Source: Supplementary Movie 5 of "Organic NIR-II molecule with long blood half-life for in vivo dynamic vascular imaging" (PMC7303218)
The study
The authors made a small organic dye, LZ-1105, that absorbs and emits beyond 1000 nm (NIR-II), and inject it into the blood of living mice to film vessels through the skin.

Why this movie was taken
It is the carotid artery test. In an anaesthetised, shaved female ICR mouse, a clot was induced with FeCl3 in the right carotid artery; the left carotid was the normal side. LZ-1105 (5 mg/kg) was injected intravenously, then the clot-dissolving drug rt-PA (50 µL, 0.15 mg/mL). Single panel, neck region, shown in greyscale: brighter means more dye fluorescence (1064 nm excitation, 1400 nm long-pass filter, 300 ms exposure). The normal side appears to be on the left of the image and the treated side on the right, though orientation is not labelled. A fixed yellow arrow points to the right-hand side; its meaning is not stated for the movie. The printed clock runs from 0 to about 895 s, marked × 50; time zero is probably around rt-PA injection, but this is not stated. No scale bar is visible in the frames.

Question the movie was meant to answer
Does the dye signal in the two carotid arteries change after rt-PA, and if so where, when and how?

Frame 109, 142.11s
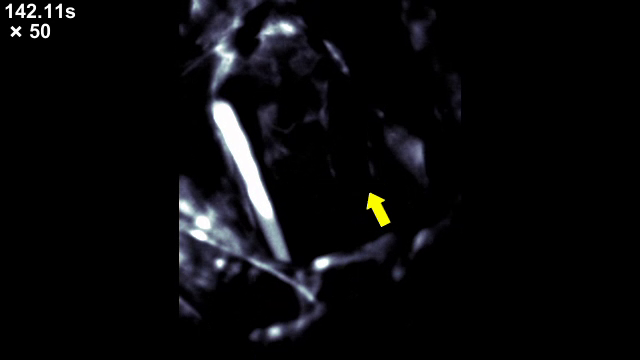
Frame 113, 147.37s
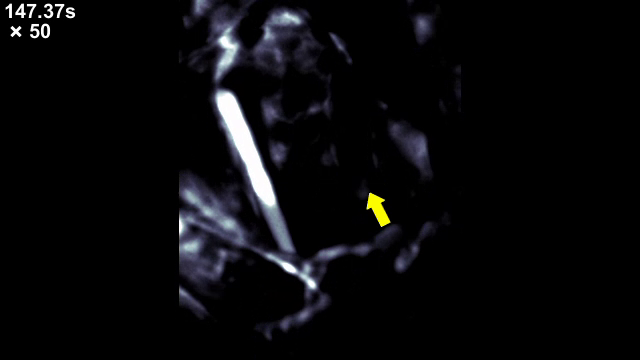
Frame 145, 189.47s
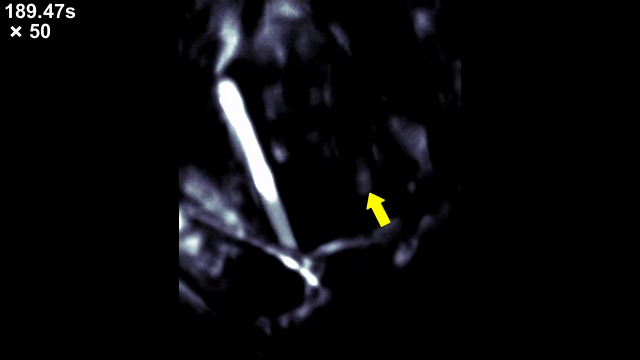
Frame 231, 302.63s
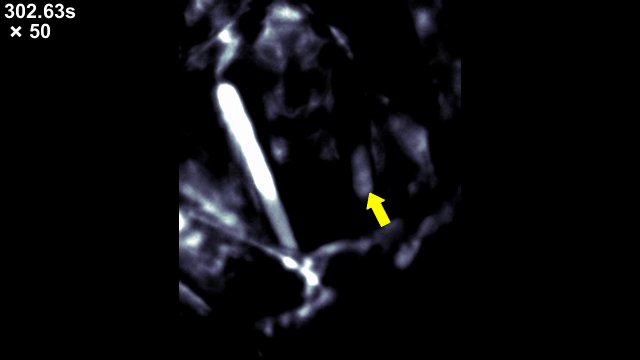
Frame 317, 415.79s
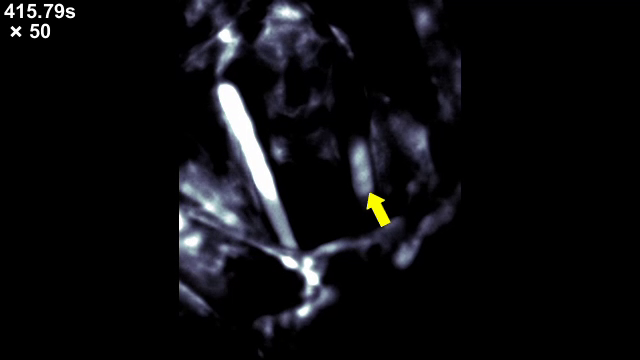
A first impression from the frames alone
The slow early signal may be dye soaking into the clot rather than an open channel. Frames: from about 145-150 s a faint patch appears mid-artery and becomes a smooth, isolated rod that brightens over minutes, with no visible link to a source. The later gains are abrupt, reach saturation and partly reverse, so the two phases behave differently. Established: plasma solutes can permeate a fibrin gel, and lysis raises its permeability. Inference: the slow phase may report dyed plasma permeating or binding to a loosening clot, and only the later jumps report bulk blood entry. If so, rising dye signal would overstate early recanalisation. Gradual widening of a small channel, or thinning cover, also fits.

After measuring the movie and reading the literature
Slow artery glow may precede restored blood flow
In the one mouse filmed, dye crept into the blocked neck artery at about a hundredth of a millimetre per second and brightened for minutes before a sudden fill, so the early glow is weak evidence of restored flow, but the movie cannot tell dye soaking into clot from blood slowly filling a dead end.

First the limits: one mouse, one event, clipped display, no flow measurement. The tests that would decide the mechanism (clot uptake in vitro, labelled red cells, Doppler, a carotid without rt-PA) could not be run.

The slow early signal is real. The treated rod was black until about 144 s, then brightened nearly linearly to about 177/255 by 500 s, while the subclavian vessel and thyroid were almost constant from 305 to 485 s. After a short peak and collapse near 550 s it filled abruptly at 670-690 s and extended headward.

The still frames missed three things. First, the early phase has two parts. From 150 to 300 s a graded edge crept headward at 0.16-0.21 px/s, about 10 um/s on an eye-read scale; then, at nearly fixed length and constant width, brightness more than doubled, fastest at the far end. Second, onset follows a large neck movement, and the normal side also dims around the 552 s reversal, so neither is clean evidence about the clot. Third, intact carotids also look like isolated blunt rods (Supplementary Fig. 30e), so the lack of a visible source proves nothing.

Open carotid blood moves at centimetres per second (established), so an edge creeping at micrometres per second is unlikely to be normal through-flow. The paper nevertheless plots this interval as recovered blood flux (Fig. 4c). Its axis implies about 10^-5 mL/min; the printed 0.1016 mL/min seems to omit the factor 10^-4. The caution that dye may overstate early recanalisation is reasonable for this 1 of 1 event (inference).

Soaking into clot is not established. For it: LZ-1105 lights up with fibrinogen, the clot in histology is pale and fills a vessel of rod-like width, and fibrin is permeable to proteins (PMC3681659). Against it: axial diffusion is too slow (inference), binding is weak, plasmin-treated blood is about fourfold dimmer, and the far end brightened fastest. Blood filling a blind lumen fits as well. An adjacent strip rises alongside and does not reverse, so leak or optical change is live. Equally slow fronts and minute-scale brightening occur in hindlimbs without rt-PA, which weakens specificity.

I put slow, non-normal entry at 65% (permeation 30%, blind lumen 35%), a thin channel at 18% and optical change or leak at 17%. Contrast inside an occluding clot is known clinically as perviousness (PMC8547583); my searches found no report for this dye during lysis. A useful caution, not a discovery.

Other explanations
1. Blind-lumen filling behind a retreating clot, about 35% (inside the best reading). For: headward edge in the paper's stated flow direction; widening to 300 s; lysis as a front is known (PMC5547096, abstract only). Against: brightness doubles after edge and width have nearly stopped, needing slow mixing or depth change.
2. Small through-channel widening, about 18%. For: slow gain, final full fill; slow fronts in reperfusing hindlimbs. Against: no clear filling beyond the rod before 670 s, although the vessel there is hardly visible even late, so this is not excluded.
3. Cover/optical change or perivascular leak at the FeCl3-injured vessel, about 17%. For: the lateral strip rises too and does not reverse; rod jitter follows subclavian jitter (r=0.75), so breathing or pose modulates brightness; onset follows movement. Against: sharp rod shape; neighbours rise less (blob x1.30, thyroid x1.07, rod x2.31), though the strip rises more (x3.5); strip/rod ratio is not constant; rod-strip jitter correlation is -0.05.
4. Display gain, bleaching or splice as sole cause: rejected for the slow rise (stable subclavian and thyroid).
5. 'Isolated, with no source' as evidence of soaking: rejected. Uninjured carotids in Supplementary Fig. 30e look like isolated blunt rods on both sides, and here the normal side's bright/dim break (row ~200) lies near the treated rod's lower end (row ~195); a depth or cover effect is inferred.

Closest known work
Nearest opened: PMC8547583 (opened at passages): thrombus perviousness on CT - contrast raises attenuation within an occluding clot and relates to outcome with alteplase. Same: contrast inside a clot without full recanalisation. Differs: patients, CT, single time point before lysis. Left as new: only the time course of such a signal with this dye during lysis, in one mouse, mechanism untested.
PMC7303218 (source, opened): same movie and front; calls all of it recovered blood; supplies the dye-fibrinogen data.
PMC3681659 (opened at passages): fibrin networks let proteins through; Darcy permeability varies by three orders of magnitude with fibrinogen; cites limited entry of plasma tracers into the platelet core. No lysis or carotid dye imaging.
Not opened, search openings only: PMC5547096 (tPA lysis proceeds as a front; supports the blind-lumen rival); PMC10830469 (internal fibrinolysis driven by pore expansion); PMC4342507 (Evans blue staining of fibrin thrombi); PMC8795216 (residual flow past an occlusion by permeability or collaterals).

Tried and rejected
- Gain change as source: subclavian and thyroid stable over 305-485 s.
- Constant-shape brightening with a moving threshold only: early profiles do not collapse onto the 440-500 s profile (R2 0.01-0.19 for 160-300 s), later ones do (0.54 at 350 s, 0.96-0.99 at 400-480 s; the 450 and 480 s windows overlap the reference). Early edge movement is spatial; the later phase is mostly amplitude.
- Isolated blunt shape as a sign of clot staining: intact carotids look the same.
- Partial reversal as clot behaviour: the normal side dims over the same period.
- Slow brightening as diagnostic of soaking: hindlimbs without rt-PA brighten for minutes too; those views shift and break fixed ROIs, so qualitative only.
- Movie 6 red spot: saturated, no usable kinetics.
- Rod width as evidence of a vein: about 0.85 mm fits the distended clotted artery in H&E.
- First crop was misplaced to the right of the rod and not used.

